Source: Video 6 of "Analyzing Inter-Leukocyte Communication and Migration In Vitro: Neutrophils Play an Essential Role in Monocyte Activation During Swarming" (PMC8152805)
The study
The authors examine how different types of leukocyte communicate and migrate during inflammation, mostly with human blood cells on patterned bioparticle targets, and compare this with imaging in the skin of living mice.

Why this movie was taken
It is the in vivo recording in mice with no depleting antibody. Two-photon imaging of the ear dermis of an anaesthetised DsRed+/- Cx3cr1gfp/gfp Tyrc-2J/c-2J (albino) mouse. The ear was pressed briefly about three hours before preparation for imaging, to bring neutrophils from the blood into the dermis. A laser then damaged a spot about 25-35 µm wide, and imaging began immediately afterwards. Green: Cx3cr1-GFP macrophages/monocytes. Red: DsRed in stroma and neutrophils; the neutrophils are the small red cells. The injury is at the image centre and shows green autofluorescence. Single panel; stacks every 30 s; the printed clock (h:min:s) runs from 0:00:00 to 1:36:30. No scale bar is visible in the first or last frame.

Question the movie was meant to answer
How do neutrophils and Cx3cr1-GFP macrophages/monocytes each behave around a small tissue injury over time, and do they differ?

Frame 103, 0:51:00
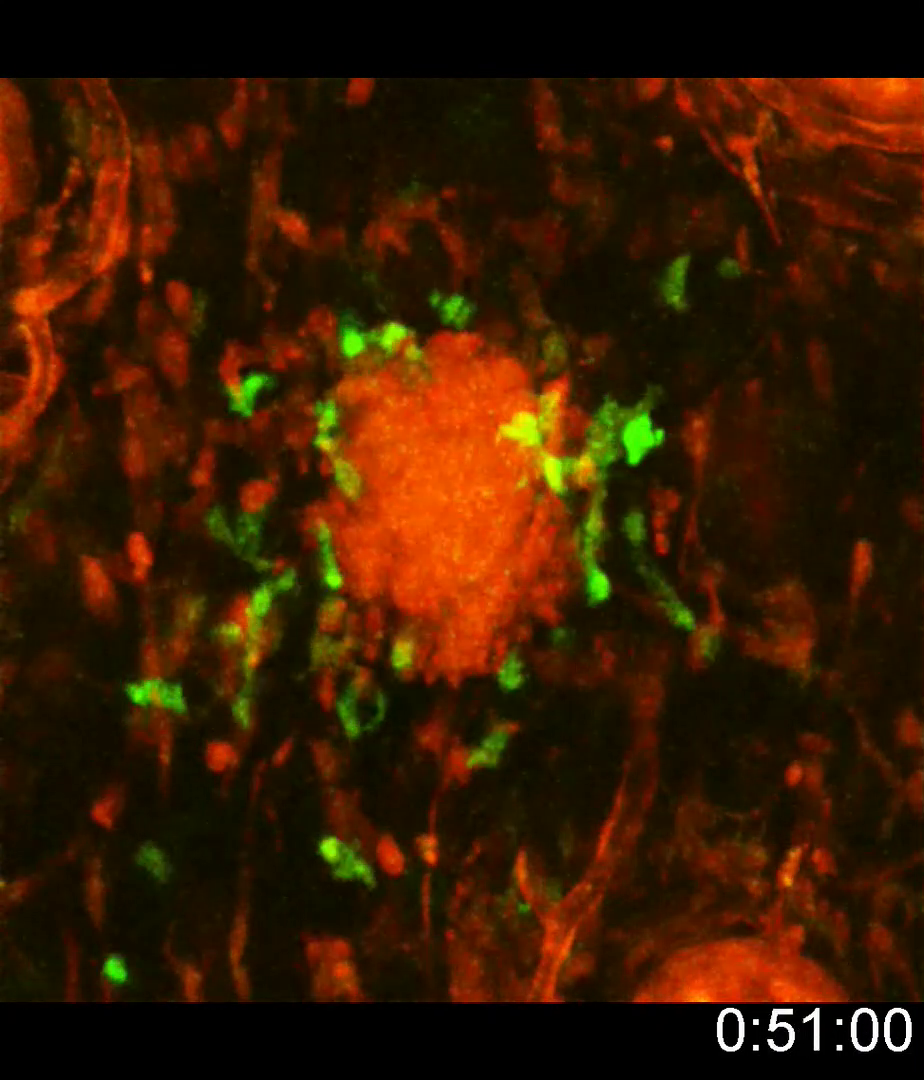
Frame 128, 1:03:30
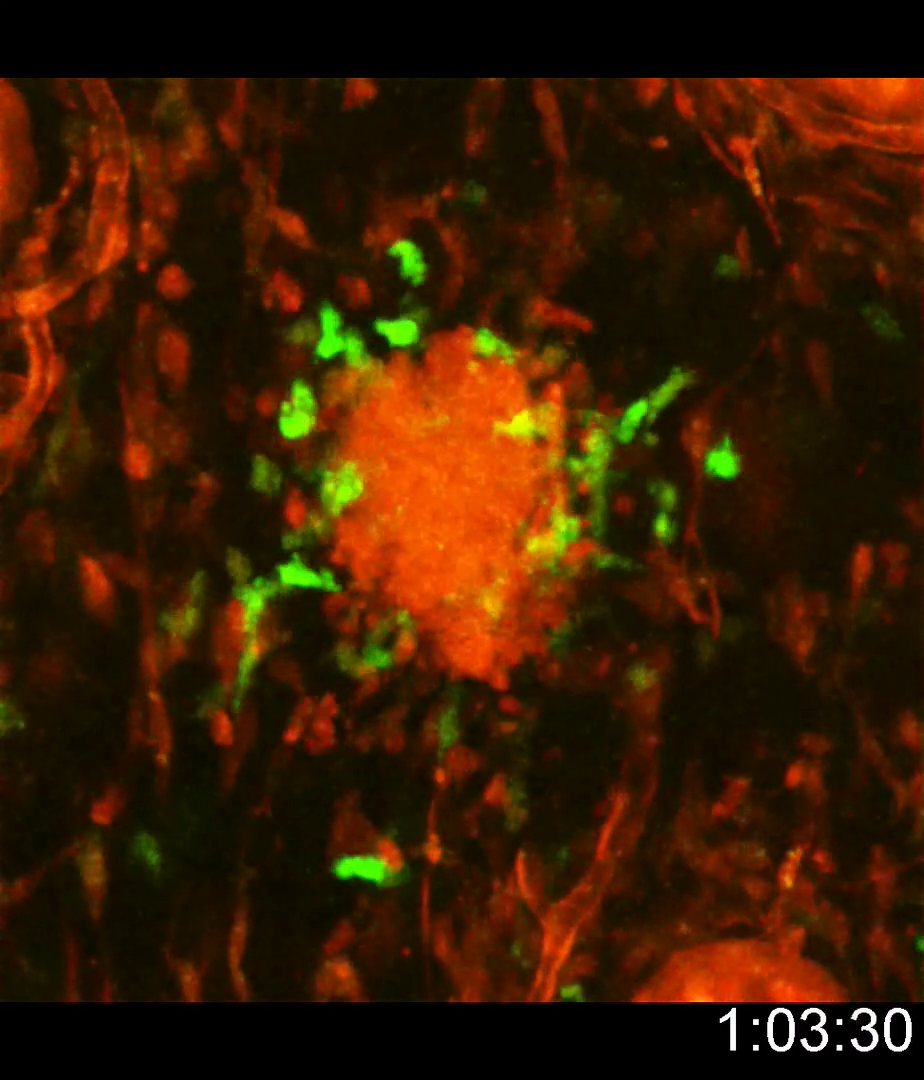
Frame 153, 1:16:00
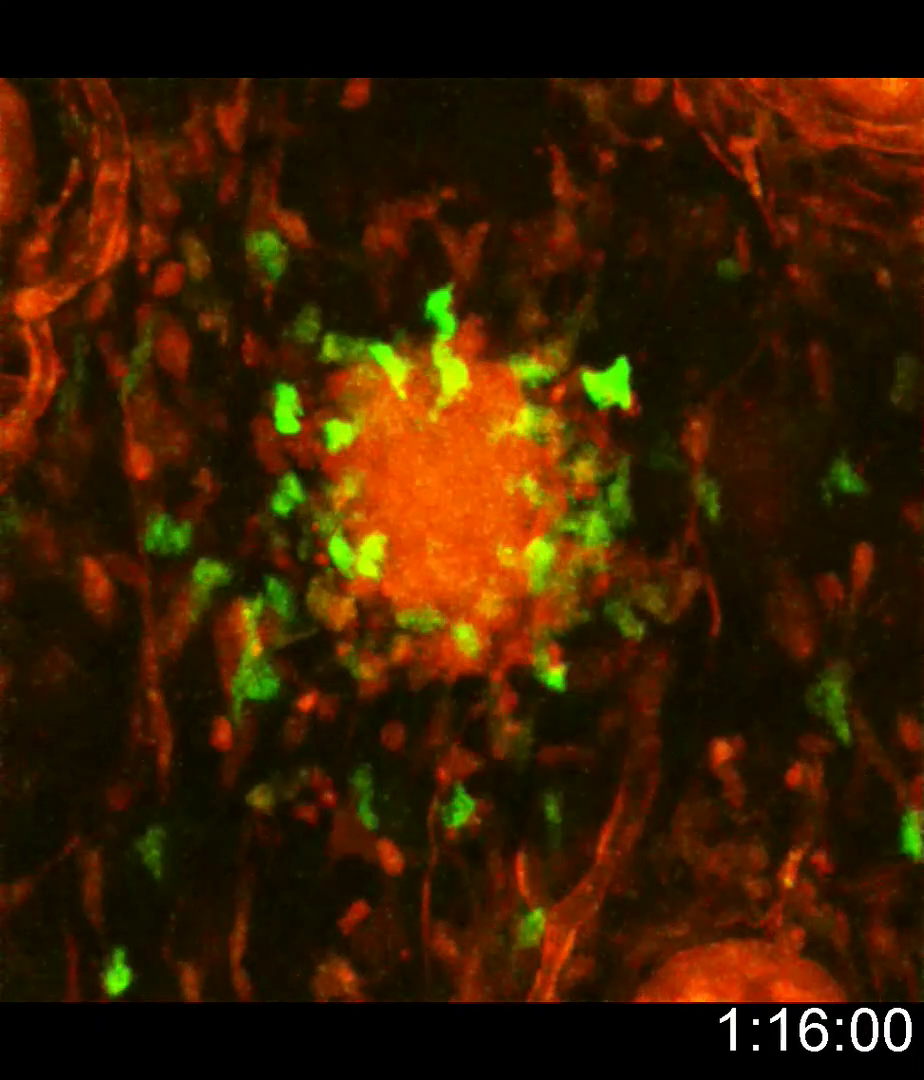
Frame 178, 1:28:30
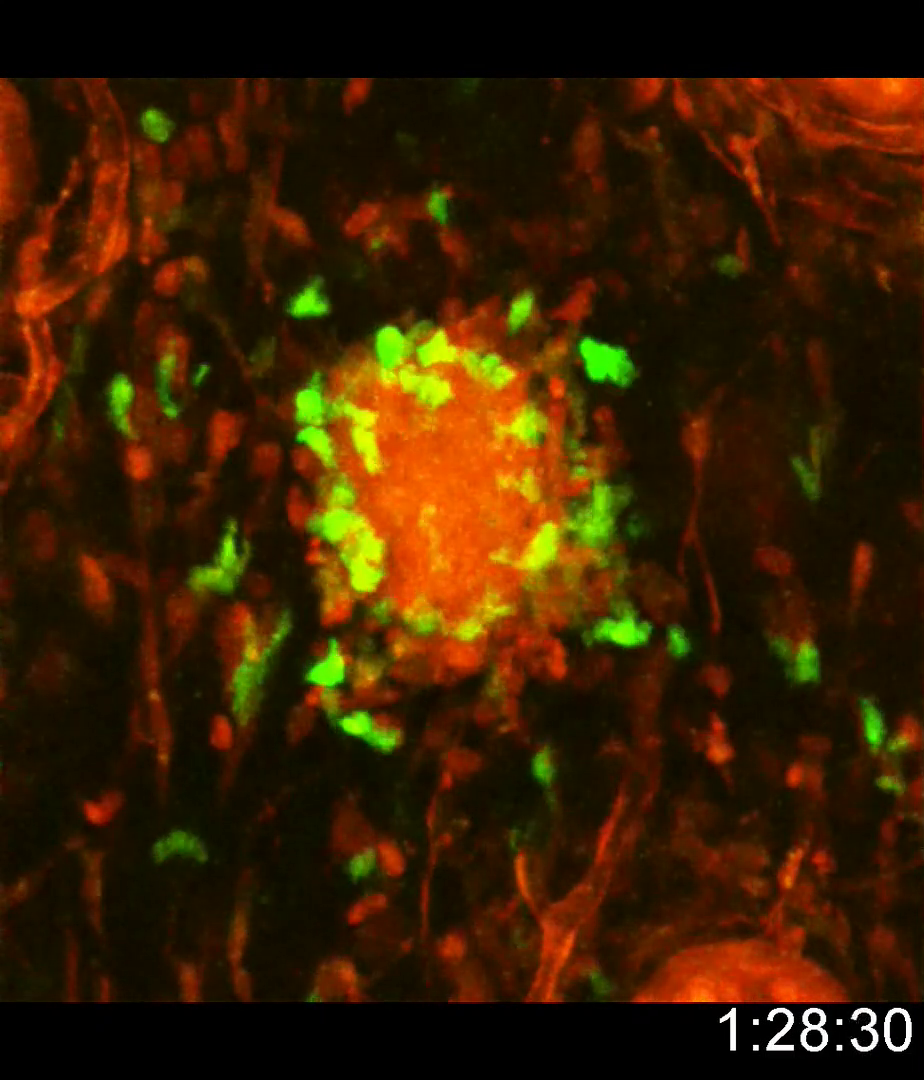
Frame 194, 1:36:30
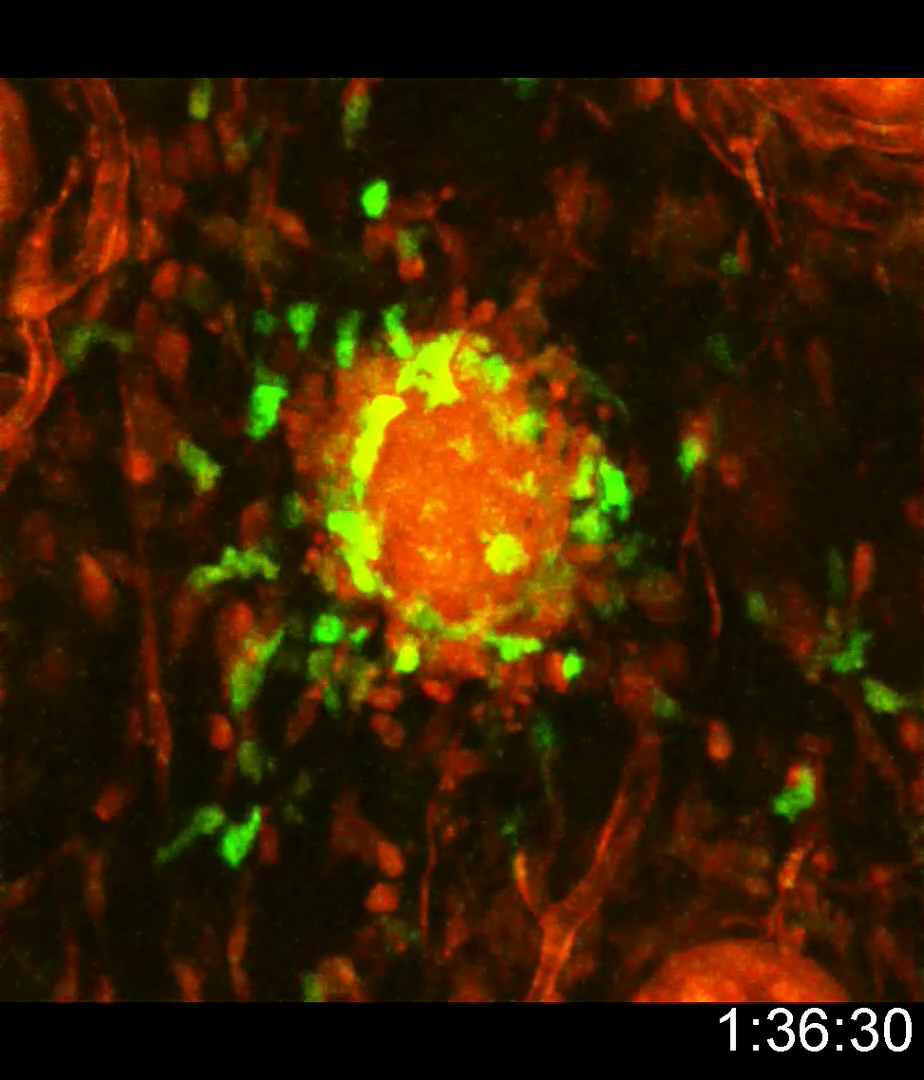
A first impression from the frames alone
The late GFP ring lies between a compact neutrophil core and looser outer neutrophils, so it may be splitting the swarm. Frames: from about 1:17 GFP cells are not simply outside the mass. Loose DsRed neutrophils remain outside the GFP arc, clearly below and along the right, while a dense, smoother core lies inside. Inference: GFP cells may wedge into a plane of weaker neutrophil adhesion and separate a trapped core from a shed mantle, which differs from cloaking from outside. This could explain why total size holds while the GFP-free core shrinks. A projection could give the same picture if GFP cells lie over the shoulder of a dome-shaped swarm.

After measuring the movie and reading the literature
Macrophages overlap a neutrophil swarm's edge; splitting unproven
In one injured mouse ear, the late ring of macrophages overlaps the loose edge of the neutrophil cluster; neutrophil signal there drops only slightly, with no shrinking centre and no outward drift, so a deep split is unlikely, but a thin one cannot be ruled out in a flattened image.

What cannot be tested comes first: with one flattened movie of one swarm there are no optical sections, no labelled core neutrophils and no resolvable cells crossing the ring. Depth, cause and mixing stay open.

After a laser wound in mouse ear skin, neutrophils pack into a cluster and Cx3cr1-GFP macrophages/monocytes gather later. The first reader saw that by 77 min green cells lie between a smooth core and looser outer red cells, and proposed that they split the swarm.

The picture is there. GFP crosses 92% of rays at frame 155 and all at frame 194; 47% of nearby GFP signal lies over the loose margin, 28% over the core, 25% outside. But the dense centre and loose edge existed before the ring closed, with a margin of 46-53 px at frames 61-126. It later widened to 62-65 px.

A split deep enough to see should open a trough. Deep red minima coincide with GFP more than chance in only 2 of 40 frames, while artificial 30% losses are detected. Core area holds at 2,958 to 3,044 um2 while its GFP-free part falls from 2,582 to 1,466, though locally the core edge moved in for 5 of 12 sectors and out for 7. Average outer red texture does not drift outward, although the same method reads the early influx. The outer edge advanced in 12 of 12 sectors, yet GFP-negative red area grew in none.

Some measurements go the other way. Near the core edge, GFP-positive pixels are dimmer in red than matched neighbours in 40 of 40 frames, by 15 counts, beyond all 11 rotated controls. Red falls by about 6 counts when GFP arrives (36 of 44 frames). Shallow minima favour GFP in 34 of 40 frames, but also in 36 of 40 frames at 61-100, before the ring. A smooth arc hugs the core at upper left. So there is a small real loss of neutrophil signal, while most remains: about 195 counts against 84 in isolated GFP cells.

The likeliest reading, an inference, is macrophages over, under and among neutrophils at the swarm's shoulder. A thin displacement layer is possible; a deep split is not supported. The paper already states that macrophages assemble around the cluster, and Fig 4A shows the overlap; the supplement adds only a caption. Neither other movie opened can repeat it, and the probable prior reports could not be read.

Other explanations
A. Splitting plane through most of the visible depth: about 3%. Contradicted by the absence of deep troughs (prominence 30: above chance in 2 of 40 frames), no outward flow and unchanged core area.
B. Thin or depth-limited displacement of neutrophils at the GFP layer, possibly a partial split: about 18%. For: the 15-count deficit (40 of 40 frames) and the fall on arrival (36 of 44 frames); the arc. Against: no sector link between GFP coverage and margin thickening (rho -0.18, p 0.59, n=12 sectors). The deficit also fits simple sharing of space by cells that mingle, local uptake of neutrophils, or absorption by an overlying cell; these cannot be told apart.
C. Neutrophils shed outward: about 4%. The R=90 edge moved out in 12 of 12 sectors (mean 161.5 to 175 px). But with GFP-positive pixels excluded, red area grew in 0 of 12 sectors, against 11 of 12 with them included. Much of the growth is thus GFP-positive columns; exclusion also removes neutrophils under GFP, so this is not proof.
D. Drift or splice: excluded. Display compression near R=245 limits sensitivity in the core.

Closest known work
Nearest that I opened: PMC8152805 (source). Same: delayed assembly of Cx3cr1-GFP cells around the cluster, overlap visible in Fig 4A. Left as new: only the measurement that ring and margin overlap with a small red deficit, in one movie; no new mechanism.
PMC9038224 (opened, passages): cites resident macrophages cloaking micro-lesions before neutrophils gather; here GFP cells come after.
PMC10777075 (opened, passages): neutrophil aggregates in swarming; no macrophage layer in the passages read.
PMC4182700 (opened, passages): early monocyte entry into wounds, random scouting; no ring in the passages read.
Not readable: Uderhardt 2019 (PMC6474841) and Lammermann 2013 (tried as PMC3879961). The latter may already show this ring.

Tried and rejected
Polar profiles and kymographs: smooth red fall-off, no trough at the GFP peak. The first dip test used 5 frames; rerun on all 40 frames, three prominences, pre-ring frames, rotated maps and graded injections, which weakened my first 'no dip' to 'no deep dip'. By-region dip test, 13 late frames: upper-left arc above chance in 6 of 13, bottom in 10 of 13, others 6-8 of 13. Sector correlation null, n=12. Optical flow with early influx as positive control; averages can miss opposed or vertical motion. Crossing of the ring by single neutrophils: not resolvable. Ten searches found no paper reporting macrophages splitting a swarm.

